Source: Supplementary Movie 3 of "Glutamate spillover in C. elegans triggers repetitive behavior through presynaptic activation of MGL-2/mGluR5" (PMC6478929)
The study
The authors use the nematode Caenorhabditis elegans to ask how clearance of the neurotransmitter glutamate by the CEPsh glia, which surround the worm's main neuropil, affects neural circuits and behaviour. GLT-1 is a glutamate transporter made by these glia.

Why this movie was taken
It is one of three matching locomotion films (wild type, glia-ablated, and this one, the glt-1(ok206) mutant). First-day adults crawl on an agar plate without food, after about 20 min of habituation on the plate. Images were taken at 2 per second and are presented at 5X speed. Worms look pale on a dark ground. Tracking software overlays its inferred state on each worm: green, forward movement; red, backward; blue, a turn; a magenta circle highlights reversal onset. The software assigns fractional probabilities to states; the legend does not explain intermediate colours, the arrows or worms without a mark. Single panel; no scale bar or clock is given.

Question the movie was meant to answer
How do glt-1 mutant worms move when exploring a plate without food, and how is their time divided among forward movement, backward movement and turns?

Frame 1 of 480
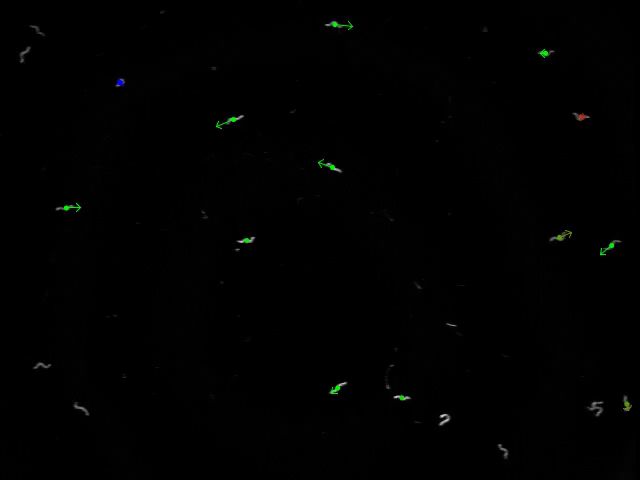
Each worm's crawling reports the balance struck in its nerve ring, the main neuropil, which is not visible at this scale. In C. elegans generally, AVB and PVC interneurons promote forward crawling, AVA, AVD and AVE drive reversals, and head motor neurons such as SMD and RIV shape the turns that reorient the animal. Sensory neurons and interneurons release glutamate onto this network, partly through receptors on AVA that favour reversal. Four CEPsh glia wrap the neuropil, and their transporter GLT-1 normally removes glutamate. These glt-1(ok206) adults lack that clearance, so transmitter probably lingers or spreads beyond its synapses; the film tests whether this changes how often worms switch motor state. After about 20 minutes without food, wild-type worms usually shift from local search, rich in reversals and turns, toward longer forward runs.

At this instant the forward circuit dominates in most scored mutants: nine are called clearly forward, and their shallow body bends fit crawling. Two more carry intermediate calls, probably mixed state probabilities. One worm is scored as mostly backward, and another is coiled tightly in a turn. Several worms are unscored. The mutants can therefore still produce all three motor states, but a single frame cannot show how long each lasts or how often they switch.

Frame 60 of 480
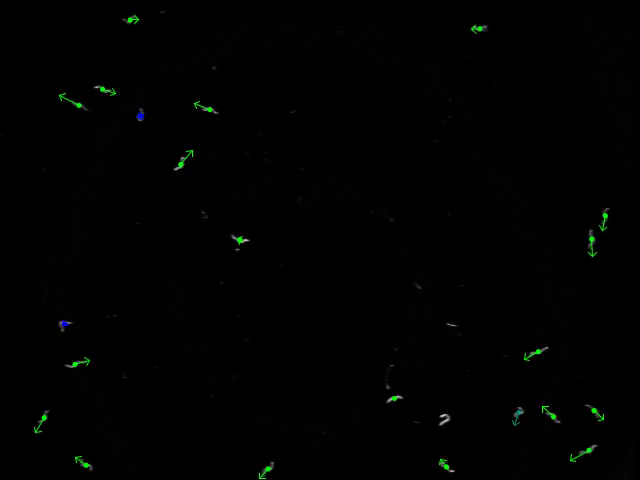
The mutants' motor circuit completes whole escape-like cycles and then falls back to forward crawling. The worm first scored as backward passed through a turn and was running forward by about frame 11. Another forward runner backed up at about 34-41, turned, and by frame 50 set off almost opposite to its original heading. Probably AVA-driven backing gave way to head and body bending, then to AVB-driven forward drive. The tightly turning worm uncurled, barely advanced, was marked at reversal onset at frames 10 and again 15, turned, ran for about 30 frames (15 s), then backed for only a frame or two at 57-58 and is turning once more. The left-side worm now turning also reversed at about 55, so both current turns follow brief backing. Such repetition would fit lingering glutamate re-exciting the reversal circuit, but wild-type worms also chain reversals and turns, so one animal cannot show a glt-1 effect.

Nineteen worms are now called clearly forward, two are turning, one is intermediate and none is backward. The rise from nine partly reflects newly scored animals rather than a shift in behaviour. Two worms called forward made little headway, and one unscored, hook-shaped worm never moved, so it is probably dead or inactive.

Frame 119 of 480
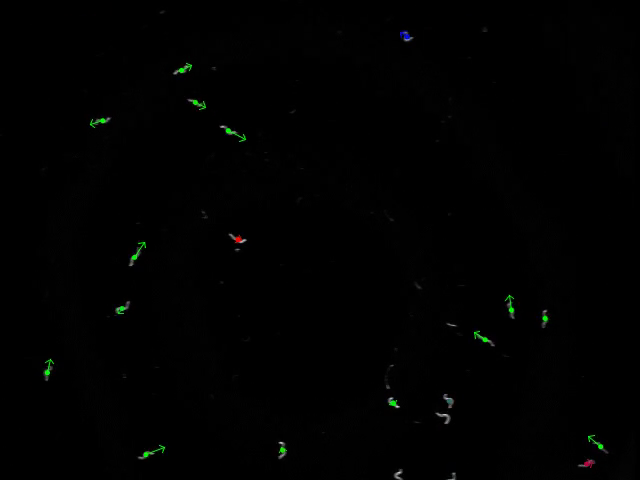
The mutants' motor circuit still defaults to forward crawling, but individual worms interrupt it with short reorientations. One lower-right runner shows the full sequence: it crawls forward, backs up from frame 87, turns by 94, then sets off by 101 at about a right angle to its old path. The interruption took only about 14 frames (7 s), probably AVA-driven backing passing to head-bending motor neurons and then AVB-driven running. A neighbour ran forward throughout, so excess glutamate, if present, does not hold every animal in the reversal state.

Touch is not an obvious trigger near the lower-right corner. Two worms pass side by side there without visible contact, each with a reversal call of a frame or two (96 and 103). The one that backs from 116 starts as the other is already running away, so this switch is probably internal, though close passage cannot be excluded. At left, another worm backs at 103-104 and turns by 108.

Fourteen worms are now called forward, two backward, one turning and one intermediate. Worms left view and touching animals went unscored, so fewer forward calls need not mean less running. The mid-plate worm alternates calls without travelling. The hook-shaped worm was bent into a new posture while a runner crawled over it between about 86 and 110, so it was probably pushed and this does not show that it is active.

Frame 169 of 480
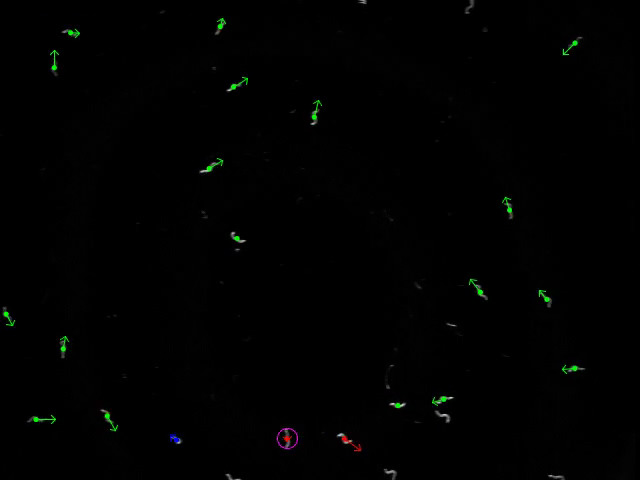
The mutants' reversal circuit repeatedly breaks into forward runs, and some worms interrupt themselves again before travelling far. Two right-side worms reoriented at almost the same time without touching each other. One backed, turned and ran again about 60 degrees off its old course, so a full sequence need not reverse the path. The other backed briefly at 120, crept forward, turned, backed, turned again and only then ran off roughly back the way it came. A third runner nearby continued throughout, which argues against a shared jolt to the plate and for switching decided within each nerve ring.

Near the lower edge, a worm that had already backed twice, about 17-26 frames earlier, and then turned is now marked at a fresh reversal onset after barely moving. Another, beside the hook-shaped worm, turned, ran for about 17 frames, was marked at a reversal onset at 147, turned again by 150 and then ran, so its second turn followed brief backing. Glutamate that GLT-1 would have cleared might re-excite AVA and the turning neurons in this way, though spontaneous switching could look alike.

Eighteen worms are now forward, two backward and one turning, so interruptions are short. The hook-shaped worm stayed put, so it is probably inactive.

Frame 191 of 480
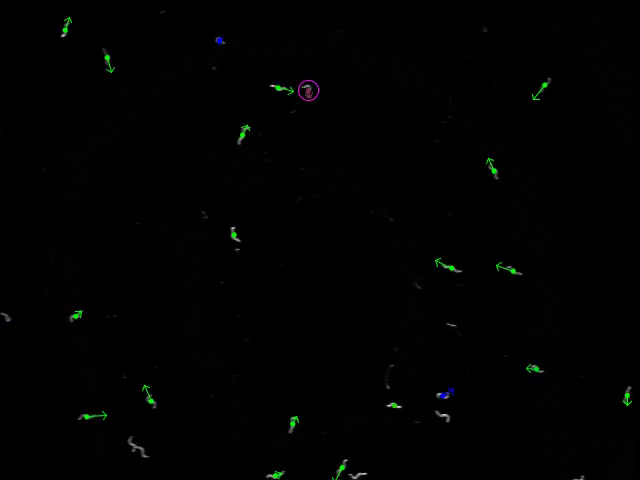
The mutants' reversal circuit keeps firing in individual worms while the population balance holds: eighteen are forward, two turning and one at a reversal onset. Near the top, one runner stopped, backed from 176 to about 183, then bent into a turn, in the order expected if AVA-driven backing hands over to head-bending neurons. The worm beside the hook-shaped animal, which last reversed near 147, did the same after a run of about 25 frames, though brushing its neighbour may have triggered it. Another upper worm slowed and turned at 184 before its reversal onset at 191, so the two programs can also run in the opposite order.

The upper-left runner swung from sideways to downward without leaving the forward state, probably by gradual head-bend steering. Most right-side runners continued, so any excess glutamate still permits long runs.

The lower-edge worm's marked reversal had ended by about frame 172, weakening my suggestion of glutamate re-excitation there. The mid-right worm left of the hook-shaped animal passed through backward calls almost without moving, so its calls are weak evidence of circuit switching.

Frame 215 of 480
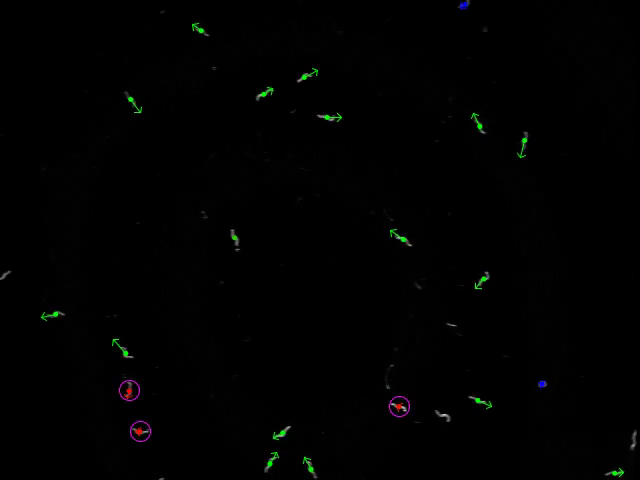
The mutants' reversal circuit hands over to turning and then back to running in several worms at once, each within about 12-20 frames. At the left edge and near the lower edge, two worms backed, turned and set off almost opposite to their old headings, as expected if AVA drive gives way to head bending, then to AVB drive. Near the top, last note's reversing worm also completed its turn and runs, while the neighbour beside it backed only briefly and resumed without a turn call; their closeness makes touch a possible trigger.

The handover is not fixed. One lower-right worm has been called turning since about frame 195 with little travel and no visible reversal.

Two lower-left worms now start reversals together, some 12 frames after crossing at close range and no longer touching, so contact is not an obvious immediate cause. The third reversal mark sits on the nearly stationary worm and is weak evidence. Seventeen are forward, three backward and two turning, so running still dominates; any glt-1 effect on switching needs the wild-type film.

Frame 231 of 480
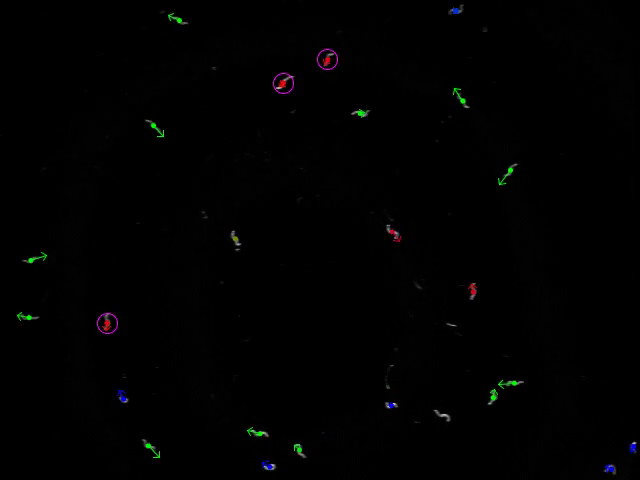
The mutants' reversal circuit now switches on in many worms within a few frames. Forward calls fall from seventeen to twelve, while five worms are backward and six turning, with a similar number scored, so this is a real, if perhaps transient, dip in running. Onsets are staggered from about frame 221 to 231 and several runners never pause, which argues against one jolt to the plate. Two upper runners start reversing in the same frame, 231, without touching: one had backed briefly near 198, the other had run forward uninterrupted for well over 100 frames. A recent reversal is therefore not needed for a new one. Lingering glutamate repeatedly exciting AVA would fit some of these events, but so would chance clustering.

Touch probably started one bout: near the lower edge, a worm ran nose-first into the side of a crossing neighbour, backed from 221, then turned by 227.

The two lower-left worms that reversed together diverge: one ran again within three frames, while the other is still turning, so each nerve ring sets its own exit. The long lower-right turn did end in a run by frame 218.

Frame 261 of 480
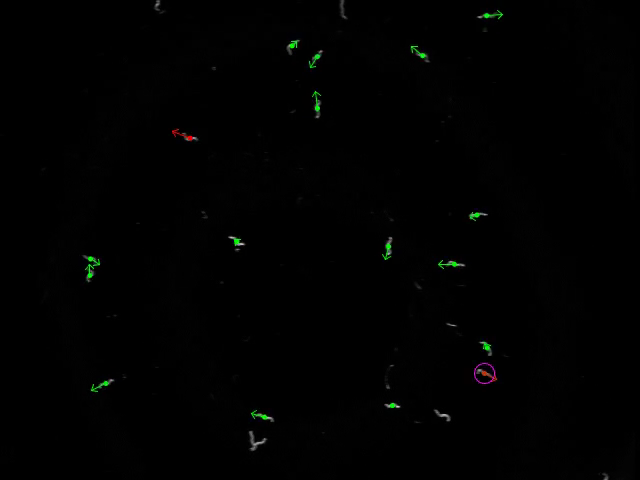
The mutants' reversal circuit re-fires before some animals have run far. The upper reversing worm backed, turned, ran briefly, then backed and turned again before running down-plate. The mid-right worm also made two reversal-turn cycles, separated by only a short run, and the lower-left turning worm ran, backed and turned again. All three are running by frame 261. Three repeats within about 30 frames (roughly 15 s) would fit uncleared glutamate leaving AVA or its inputs excitable, perhaps through receptors outside the synapse, but only wild type can show whether this is unusual.

Other nerve rings escaped at once: the second upper worm and the left-side worm went from a backward call of a frame or two to sustained running with no turn seen, while two right-side runners never paused.

Contact has an unclear role: two lower-right worms were entangled until about frame 253, and one starts a reversal at 261, some seven frames (3-4 s) after they part, while the other runs on. An after-effect of touch is possible, but nothing shows it. An upper-left worm, touching nobody, has backed since 257.

The earlier dip proved transient: fifteen worms are forward, two backward and none turning, though fewer are scored and such counts hide the repeated cycles.

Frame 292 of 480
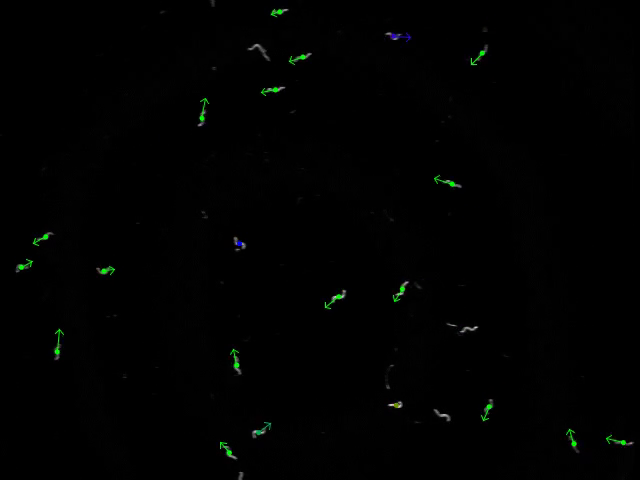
The mutants' reversal circuit is firing again in some worms after only a brief run. The upper-left worm backed, turned, ran for a few frames, then backed and turned a second time before settling into a run. That adds to the repeated cycles noted earlier, consistent with uncleared glutamate leaving AVA excitable but not proof of it.

One right-side worm is called turning for about 17 frames (264-280) with no backward call. It curls tightly, slides most of a body length away from its first bend, curls again and leaves roughly 50 degrees off its old course. That slide could be backing hidden under the turn call, so it is poor evidence for a turn made by head-bending neurons alone. Two peripheral runners instead steered through roughly a right angle or more while staying forward, so reorientation need not use either program.

Touch probably contributed at the left side, where two worms met and lay side by side. One gets a backward call as they part (about 267), turns and runs off; the other slows and later reverses at 282, turns and runs. The first call comes just as scoring resumes, so its head may have been misassigned. A top-right runner, touching nobody, also reversed and is now turning.

Seventeen worms are forward, two turning and none backward, so running dominates. The mid-plate worm's changing calls involve no travel.

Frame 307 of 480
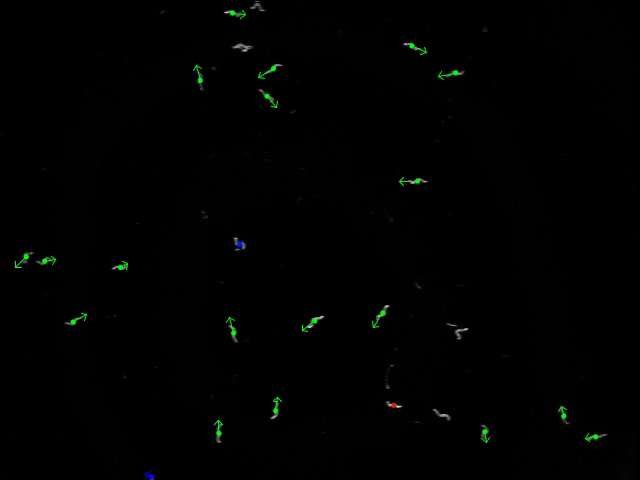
The mutants' forward circuit holds most worms in sustained runs: nineteen are forward, and no travelling animal shows clear backing. The earlier cycles of repeated reversal therefore come in bouts, not continuously. Any lingering glutamate evidently does not keep AVA active, though a lull this short could be chance.

Turning still occurs on its own. Among the upper-left runners, one slowed, bent sharply in place for a few frames, then ran almost opposite to its old heading with no backing seen, probably head-bending motor neurons acting without AVA. The top-right worm completed its earlier reversal-turn and is running. Several others, including the lower-left edge worm and two near the bottom, curved gradually while forward, as expected from biased head bends.

Two left-side worms passed at very close range and both kept running, so proximity does not reliably trigger reversal. The only backward call, left of the hook-shaped animal, involves almost no travel. One turn-called worm has just entered at the lower edge, and the mid-plate worm stays put.

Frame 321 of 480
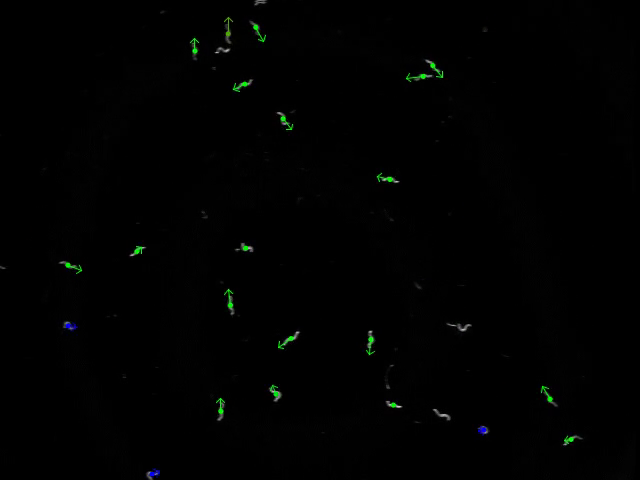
The mutants' reversal circuit restarts in a few nerve rings while forward drive holds in the rest. The lower-left edge worm and a lower-right runner, far apart and touching no visible neighbour, both begin backing by about frames 312-314, then curl into turns by frame 319. This is the expected handover from AVA-driven backing to head-bending motor neurons, and neither has yet resumed running. The previous lull therefore lasted only seconds, consistent with bouts of excitation.

A third runner near the lower edge is called backward only briefly, around frame 316, then resumes forward with a sharper body bend and no turn call. Reversal drive there probably ended too early to recruit a full turn.

Touch again fails to force reversal: two upper-right runners meet and both keep a forward call. Near the top, what had been a single unscored shape is now two worms, probably a pair separating after contact.

Eighteen worms are forward, three turning, none backward and one intermediate. The mid-plate and mid-right worms were re-called forward without travelling, so they add little.

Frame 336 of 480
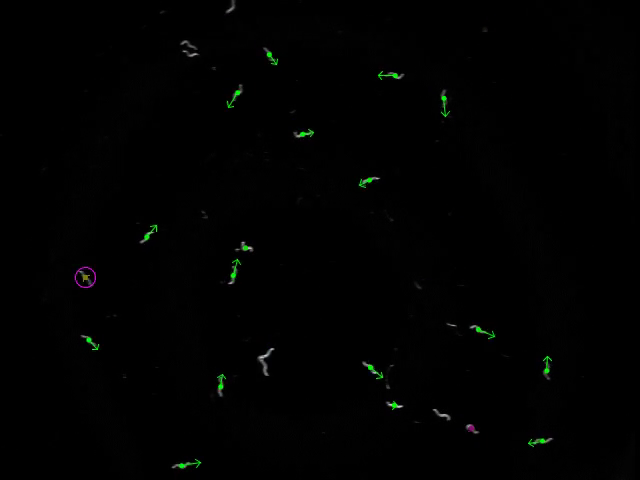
The mutants' reversal circuit re-fires quickly in one animal but not in its counterpart. Of the two worms that reversed together earlier, the lower-left one left its turn by frame 323 and has run since. The lower-right one ran briefly, was marked at a new reversal onset at frame 333, and is now curled with a mixed call. That would fit uncleared glutamate leaving AVA excitable, but it had advanced close to a stationary worm, so touch could also explain it.

Near the top, another runner reversed, turned and resumed running within about ten frames, but its heading changed only modestly. The left-side runner slowed and has just reached a reversal onset with nobody nearby, probably an internally generated switch.

A mid-right worm is called turning from 324 to 334 with no backward call, then runs. It had lingered unscored against a motionless object until 323, so backing could have preceded the turn unrecorded, and it does not cleanly show head-bending neurons acting without AVA.

Seventeen worms are forward. Two lower-middle runners have collided and a top pair is touching, so their states are hidden.

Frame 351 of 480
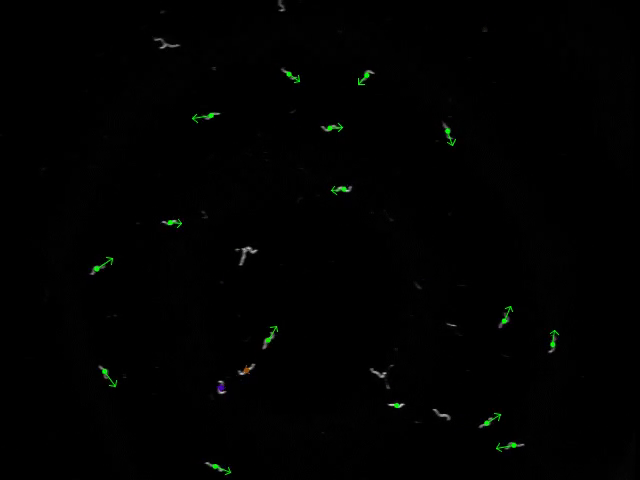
The mutants' reversal circuit hands off cleanly to turning and running in the two interrupted worms. The left-side worm goes from reversal onset through a turn to a run by frame 346. The lower-right worm also finishes its second cycle, uncurling by frame 346 and running away from the stationary animal it had approached. That direction suits touch-evoked escape at least as well as uncleared glutamate re-exciting AVA.

A lower-left runner slows with no visible contact, backs from about frame 343, and by frame 351 is bending into a turn, probably as AVA drive yields to head-bending neurons. The nearby collided pair has separated: one worm runs while the other carries an intermediate call.

Touch does not always cause visible escape: a runner that reached the mid-plate worm stays pressed against it, unscored, without obvious backing. Elsewhere forward drive persists, and a right-side runner swings through a wide arc by gradual steering. Sixteen worms are forward, one is turning and one intermediate; contacting worms remain unscored.

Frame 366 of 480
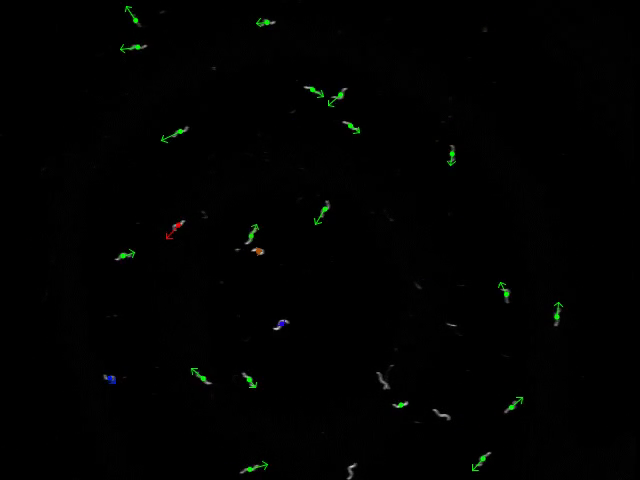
The mutants' turning circuit is now closing several reorientations. In the lower middle, the worm that had backed finishes its turn and runs by frame 359. The partly scored member of the collided pair carries calls that lean backward until about 351, curls tightly from 354, then leaves in roughly the opposite direction by 363. Its mixed calls just after contact leave it uncertain whether it truly backed. Its former partner ran on, slowed at 363, was marked at a reversal onset at 364, backed for two frames and is turning by 366. So brief AVA drive probably preceded this turn and perhaps the first one too. The partner's reversal came some 18 frames after they parted, so an after-effect of contact is possible but not evident.

The lower-left edge worm, touching nobody, slows, is backing by frame 359 and turning by 362-363, a quick handover from reversal to head bending. A left-side runner also slows and is backing by 363.

The runner I described as pressed against the mid-plate worm stalled there for several frames, then crawled across it and left forward, so touch can delay a run without reversing it. The top pair has also separated into forward runs. Forward drive dominates: nineteen forward, two turning, one backward, one intermediate.

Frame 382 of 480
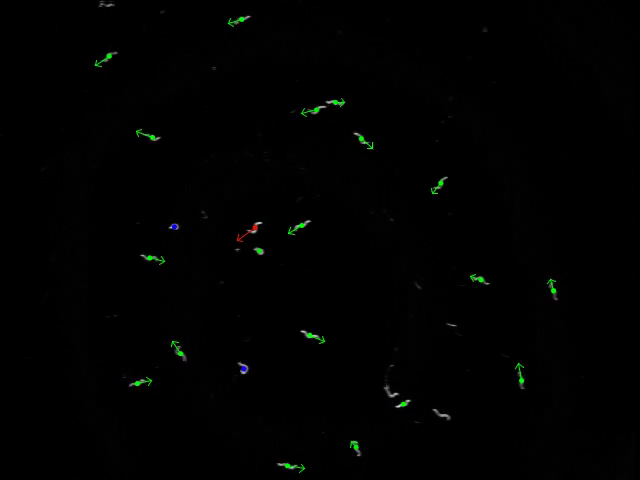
The mutants' reversal circuit re-fires in a lower-middle worm that had only just completed a reorientation. It slows with nobody touching it, backs by frame 374, carries a mixed backward-turn call at 377 and is tightly curled by 382. AVA drive therefore probably overlaps with recruitment of head-bending neurons. Uncleared glutamate could promote such an early repeat, but it is not required.

Turn exit varies widely. The lower-left edge worm runs by frame 369 and the former collision partner by 371, whereas the left-side worm, backing at 366, is still turning at 382. Near the top, another runner turns for several frames without visible backing, then resumes close to its old heading.

The worm that recently passed the mid-plate animal begins backing at 379, well clear of its neighbours, so an immediate touch is unlikely. In contrast, an upper pair meets, becomes unscored, then separates with each worm continuing roughly onward. Running persists: nineteen forward, two turning, one backward. The bottom worm's momentary reversal call involves almost no travel.

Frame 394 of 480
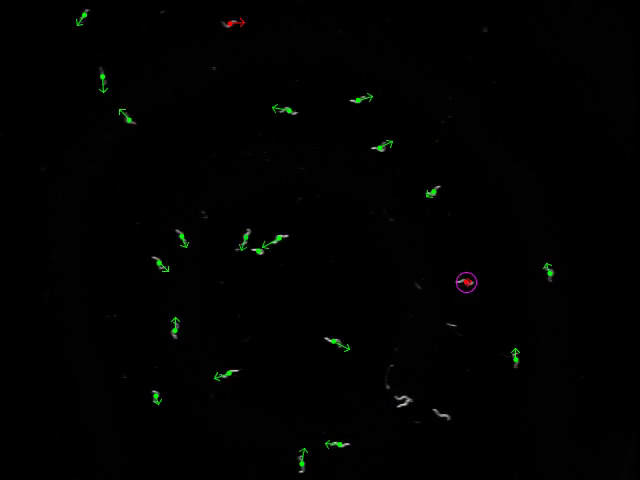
The mutants' forward circuit regains all three worms that were reorienting, while two new reversals begin. The worm that recently passed the mid-plate animal backs until about frame 384, shifts to a mixed backward-turn call at 386, turns through 392 and now runs almost back the way it came. The whole cycle took about 15 frames, probably AVA-driven backing giving way to head bending. The lower-middle worm's second cycle ends in a run by 386, and the left-side worm's long turn by 390.

Reversal drive can also abort: a left-side runner and an upper-right one each get a backward call for only a frame or two, barely travel, then resume forward. The bottom-edge worm turns through roughly a right angle with no backing seen.

The top runner slows, passes through a mixed call and backs by 394, while a mid-right worm just starts a reversal. Both are untouched, so these switches are probably internally generated. Twenty worms are forward, two backward and none turning, so failed glutamate clearance still leaves reversals short.

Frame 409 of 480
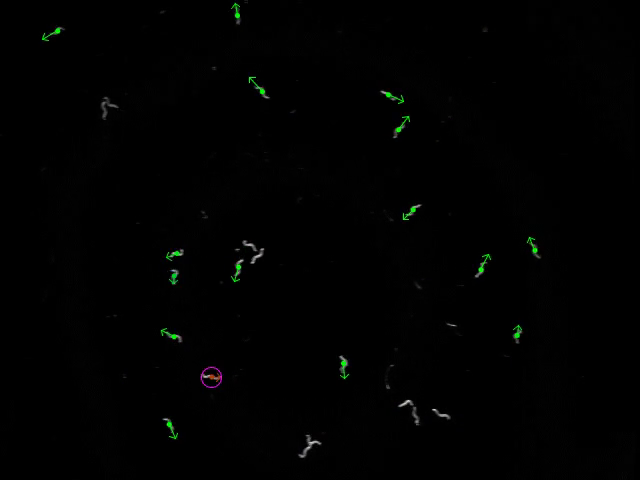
The mutants' reversal circuit completes three fast cycles in separate, apparently untouched animals, each ending in forward drive. The top runner backs through frame 397, turns from 399 to 405 and leaves by 407 at roughly a right angle to its old path. The mid-right worm takes only about ten frames from reversal onset to renewed running, and a left-side worm is backing by 397, curled by 401 and running by 409. Mixed backward-turn calls in the last two suggest that head-bending neurons are recruited while AVA drive fades.

Touch probably acts nearby: two left-side runners converge, the upper one is marked at a reversal onset at 404, the lower curls by 407, and both run apart by 409. In contrast, a lower-left runner stalls alone, is marked at a reversal onset at 405 that fades within two frames without visible travel, and is marked again at 409, now moving backward. Reversal drive there probably failed once before taking hold, with no neighbour to trigger it.

Fifteen worms are forward, one is mostly backward and none turning. The fall from twenty chiefly reflects three touching pairs becoming unscored, not weaker forward drive.

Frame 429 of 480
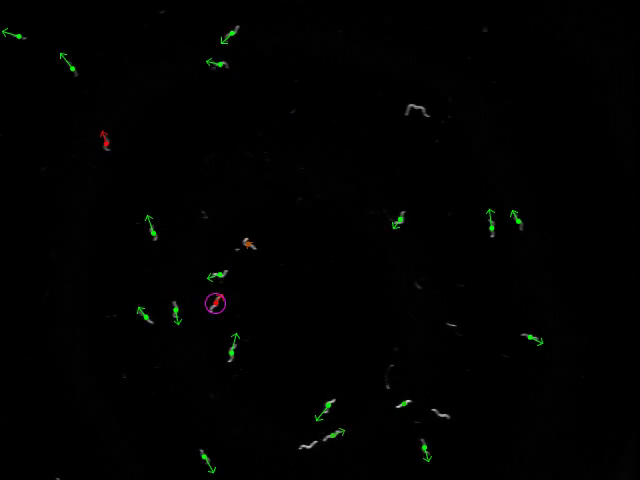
The mutants' reversal circuit fires in three widely separated, untouched worms within about three frames, and each cycle closes in about 10-14 frames. The lower-left worm backs from 409, curls tightly by 416 and runs by 419 almost opposite to its old course. The mid-right worm and one at the far right are both marked at onset at 412 and turning at 416; the first resumes close to its original heading, the second swings through more than a right angle. Brief AVA drive probably recruits head-bending neurons each time, while the bend, not the backing, sets the exit direction. Several neighbours never paused, so chance clustering fits better than a common jolt.

Contact ends differently: one member of the upper-left pair runs down-plate, slows by 426, then backs long after separating. A runner below the mid-plate worm also slows before its onset at 429, with a neighbour close but not touching.

Eighteen worms are forward, two backward, none turning and one intermediate; the rise mostly reflects pairs separating. Two upper worms remain entangled and unscored.

